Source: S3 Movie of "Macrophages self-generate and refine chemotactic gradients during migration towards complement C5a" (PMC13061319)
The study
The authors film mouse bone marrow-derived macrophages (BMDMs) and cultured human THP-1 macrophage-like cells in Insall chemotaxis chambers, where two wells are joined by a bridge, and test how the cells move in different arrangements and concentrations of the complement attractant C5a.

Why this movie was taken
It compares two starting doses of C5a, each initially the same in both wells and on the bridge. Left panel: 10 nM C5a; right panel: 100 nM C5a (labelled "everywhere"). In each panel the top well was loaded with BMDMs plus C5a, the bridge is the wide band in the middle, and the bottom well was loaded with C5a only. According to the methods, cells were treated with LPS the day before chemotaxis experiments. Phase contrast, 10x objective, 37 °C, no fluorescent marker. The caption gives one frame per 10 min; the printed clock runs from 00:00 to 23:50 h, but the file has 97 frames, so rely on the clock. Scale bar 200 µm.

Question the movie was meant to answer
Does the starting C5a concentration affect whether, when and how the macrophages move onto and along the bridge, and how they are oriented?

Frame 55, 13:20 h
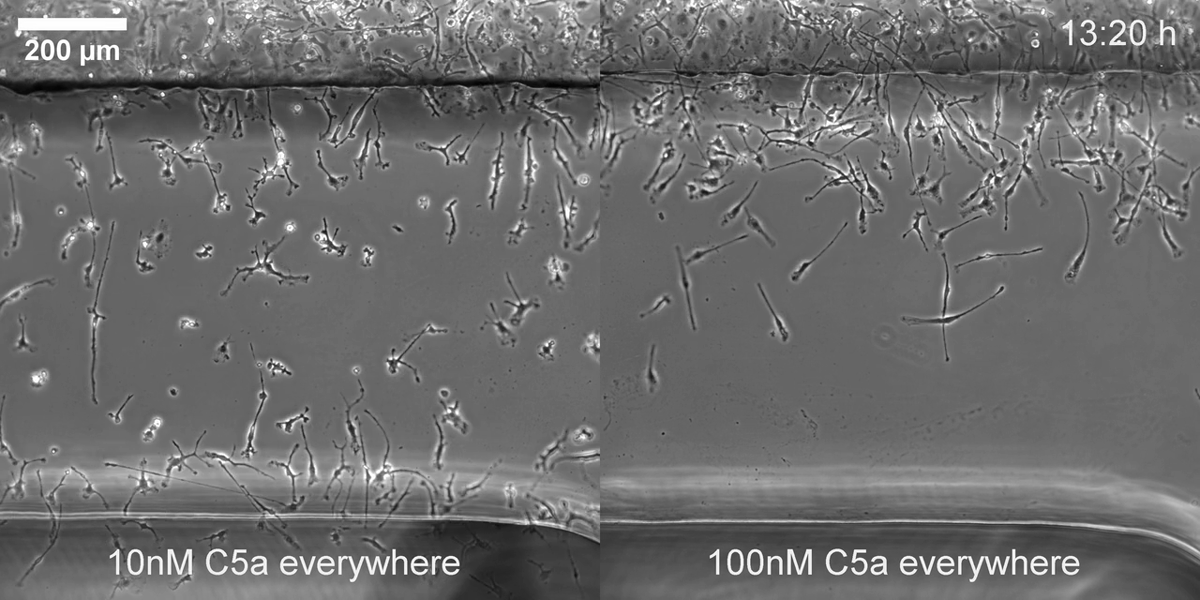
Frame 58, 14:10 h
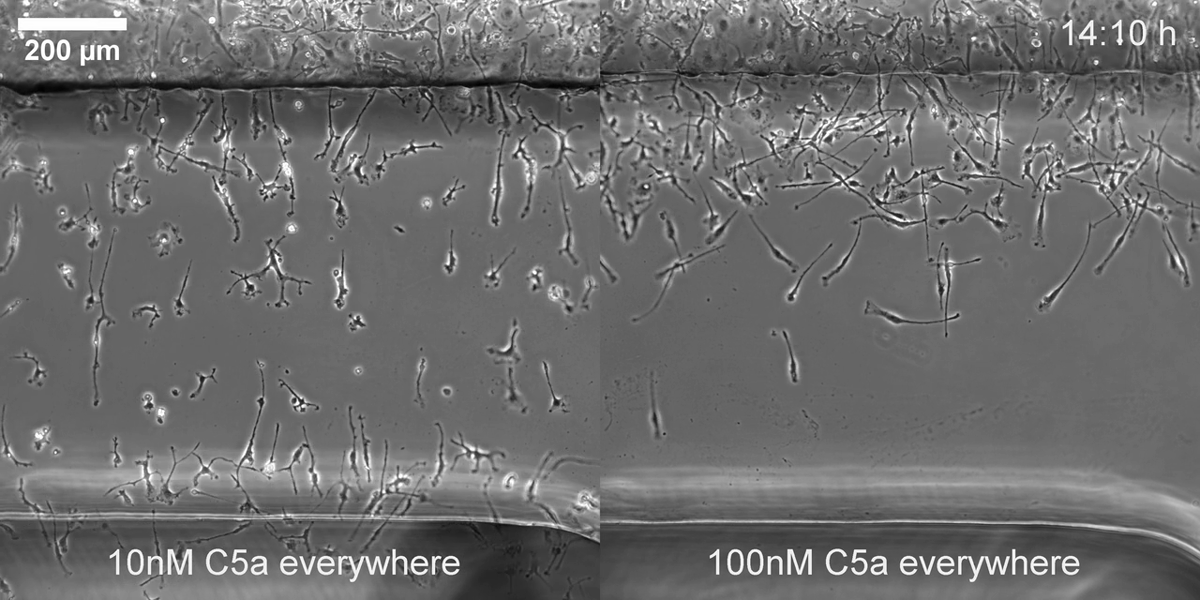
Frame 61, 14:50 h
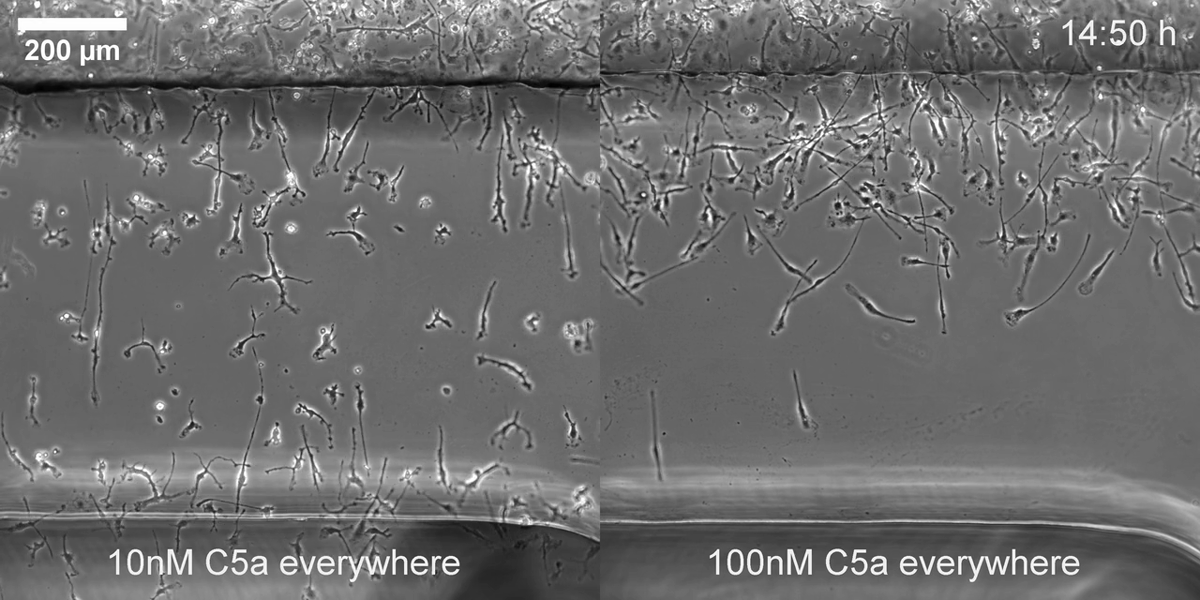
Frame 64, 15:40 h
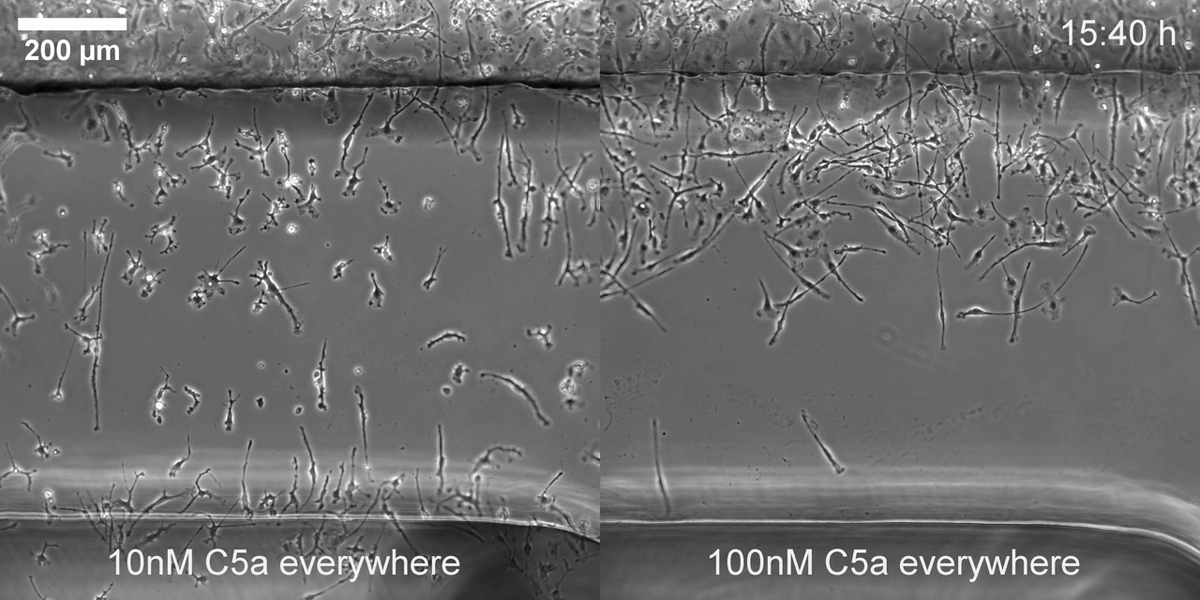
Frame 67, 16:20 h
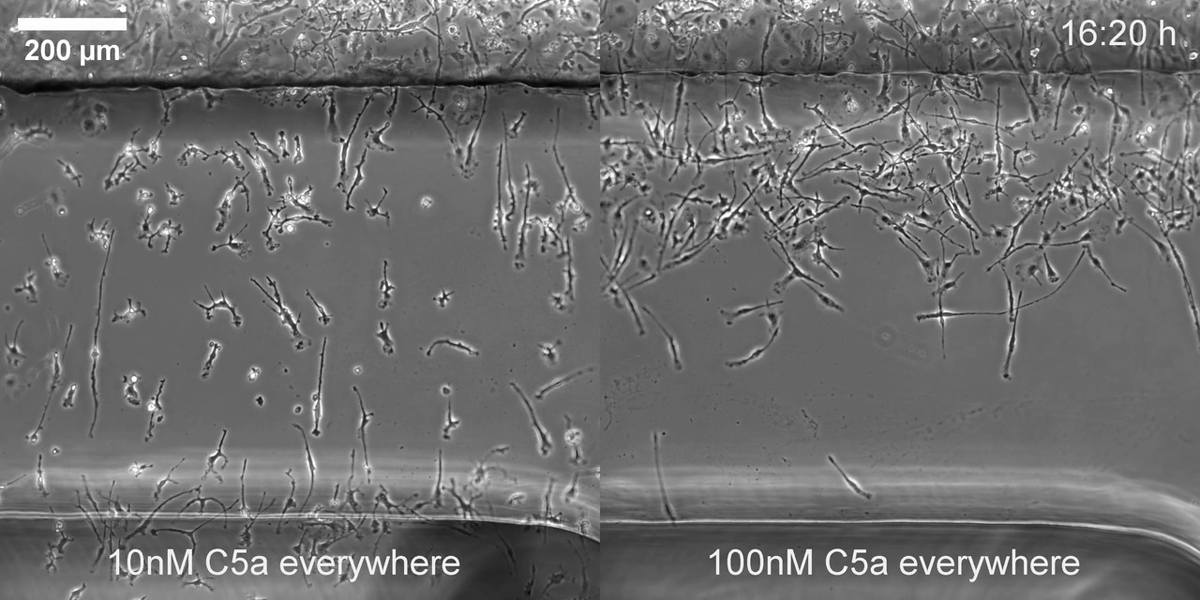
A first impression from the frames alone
Isolated leaders migrate outward well ahead of the crowd, where a simple local depletion front should give little cue. Seen: single cells separated from the band by open bridge keep crawling outward at about 2 µm/min and several enter the far well, while the band behind is slower and poorly aligned. Established: near-saturating ligand weakens direction sensing, and a single cell removes far less ligand than a crowd. A protein of C5a's size should diffuse across a bridge of this width within hours. Inference: instead of a sharp gradient confined to the band edge, a shallow bridge-wide gradient from the far reservoir to the cell-filled well may exist. Leaders might alternatively be a C5aR1-low or fast-desensitising subset, make their own local gradient, or simply be persistent cells selected by having gone far.

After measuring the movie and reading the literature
Some lone macrophages outrun the crowd in C5a
In one field at 100 nM C5a, 19 of 23 tracked macrophages ahead of the slow crowd moved outward overall and 7 of 23 got more than 200 µm ahead. Whether an attractant cue steers them, or they just keep their heading, is not settled.

In uniform 100 nM C5a, macrophages enter the bridge late and form a dense, disordered band, but some cells do not stay with it. From about 13 h to the end, single cells with long tails are separated from the band by open bridge. Of 23 hand-checked cells ahead of the average crowd edge, 19 moved outward overall by more than 50 µm, 7 reached a lead above 200 µm and 3 above 300 µm. Four made no real outward progress, including one that turned back. Mean outward cosine is 0.66 (CI 0.49-0.78) and median speed 1.1-1.25 µm/min, below the 2 µm/min first reported. The crowd edge moves at 0.71, later 0.15 µm/min; speeds inside the band were not measured. At least four cells enter the far well by eye, two on unbroken tracks.

Whether anything steers them is not settled. Labelled attractant, receptor levels and a no-gradient control at 100 nM are missing. A cell found far ahead has been selected for going outward, so I asked whether earlier heading predicts a later turn back toward the outward axis. It does not: slope 0.02, CI -0.17 to 0.17, 19 cells. Simulated persistent walkers with no or weak bias fit this and strong bias does not. But automatic tracking failed to detect steering clearly even in an imposed gradient, so the test is weak. Some results lean toward bias: the observed cosine exceeds the no-bias simulation (0.53), persistence was estimated from selected tracks and is lower by automatic tracking, the automatic slopes are negative though indistinguishable from zero, and lone cells without C5a are barely outward (0.11-0.15), though also less persistent.

The first reader's premise needs changing. A depletion front need not be confined to the band edge: the authors' 100 nM simulation shows C5a rising from band to far well, and labelled C5a at 10 nM slopes across the bridge. A bridge-wide gradient is plausible and implicit in the paper. The difficulty is saturation: with Kd 2 nM I infer well under 1% occupancy difference in mid-bridge, and only about 0.03 nM depletion by a single cell.

The source paper already blames poor clearance or 'persistent migration' into saturation for poor alignment at 100 nM, and S1 Fig shows similar isolated cells without comment. Earlier work describes front-cell saturation. The best reading is persistence with no or weak guidance, a new case of a known kind. What is left is the count of runners that the authors' 100 nM model lacks, from one field of view.

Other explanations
(1) A bridge-wide gradient strongly steers the leaders, about 18%. For: the authors' 100 nM model shows colour rising from band to far well (colour scale unknown); labelled C5a at 10 nM slopes across about 650 µm; with D 100 µm²/s diffusion across about 800 µm takes about 1 h (inference). Against: no detected turning bias and 4 of 23 cells without outward progress. With Kd 2 nM and an assumed 50 nM at midbridge, occupancy differs only about 0.4% across 30 µm (inference).
(2) Each leader makes its own gradient, about 5%. Paper's maximum uptake gives about 0.03 nM local depletion by a steady-sphere formula (inference; confinement could raise it). Mackenzie 2016 shows it is possible with much higher breakdown.
(3) A receptor-low or fast-desensitising subset, about 8%; untested, no marker. Tweedy 2016 explains front behaviour without cell diversity.
(4) Relay signal or contact repulsion at the band edge, about 8%; untested. The paper names relay as possible.
(5) Drift or artefact, about 1%: drift 2 px or less, individual paths with trailing tails.

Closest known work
Nearest: PMC13061319, the source (opened): same movie, delay, 45° alignment and the persistence-into-saturation idea. Left as new: only the tracks and counts of detached cells and the failed search for a turning bias.
PMC4794234, Tweedy 2016 (opened, keyword passages): Dictyostelium in saturating folate; directed front, and cells at the very front saturate and drop back. Here some cells instead keep going for hundreds of µm.
PMC7066204, Self-generated gradients yield robust cues, 2020 (opened, passages): saturation abolishes cues; persistent biased walk model; no lone-leader tracks seen in the passages.
PMC4992739, Mackenzie 2016 (opened, passages): one cell can carve a readable gradient in saturating attractant if breakdown is high.
PMC4980032 and PMC9395945: seen in search only, not opened.

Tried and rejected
First detector double-counted heads and tails and locked onto debris and caption letters; hand-curated. Mask with hole filling merged the band. Automatic tracking across S1, S3 and S4 gave slopes with CIs spanning zero in every panel, including the imposed-gradient positive control, so it is evidence neither for nor against steering. Outward cosine alone was rejected as proof of chemotaxis (0.53 without bias). Automatic 'furthest cell' values discarded: debris and ridge signal.

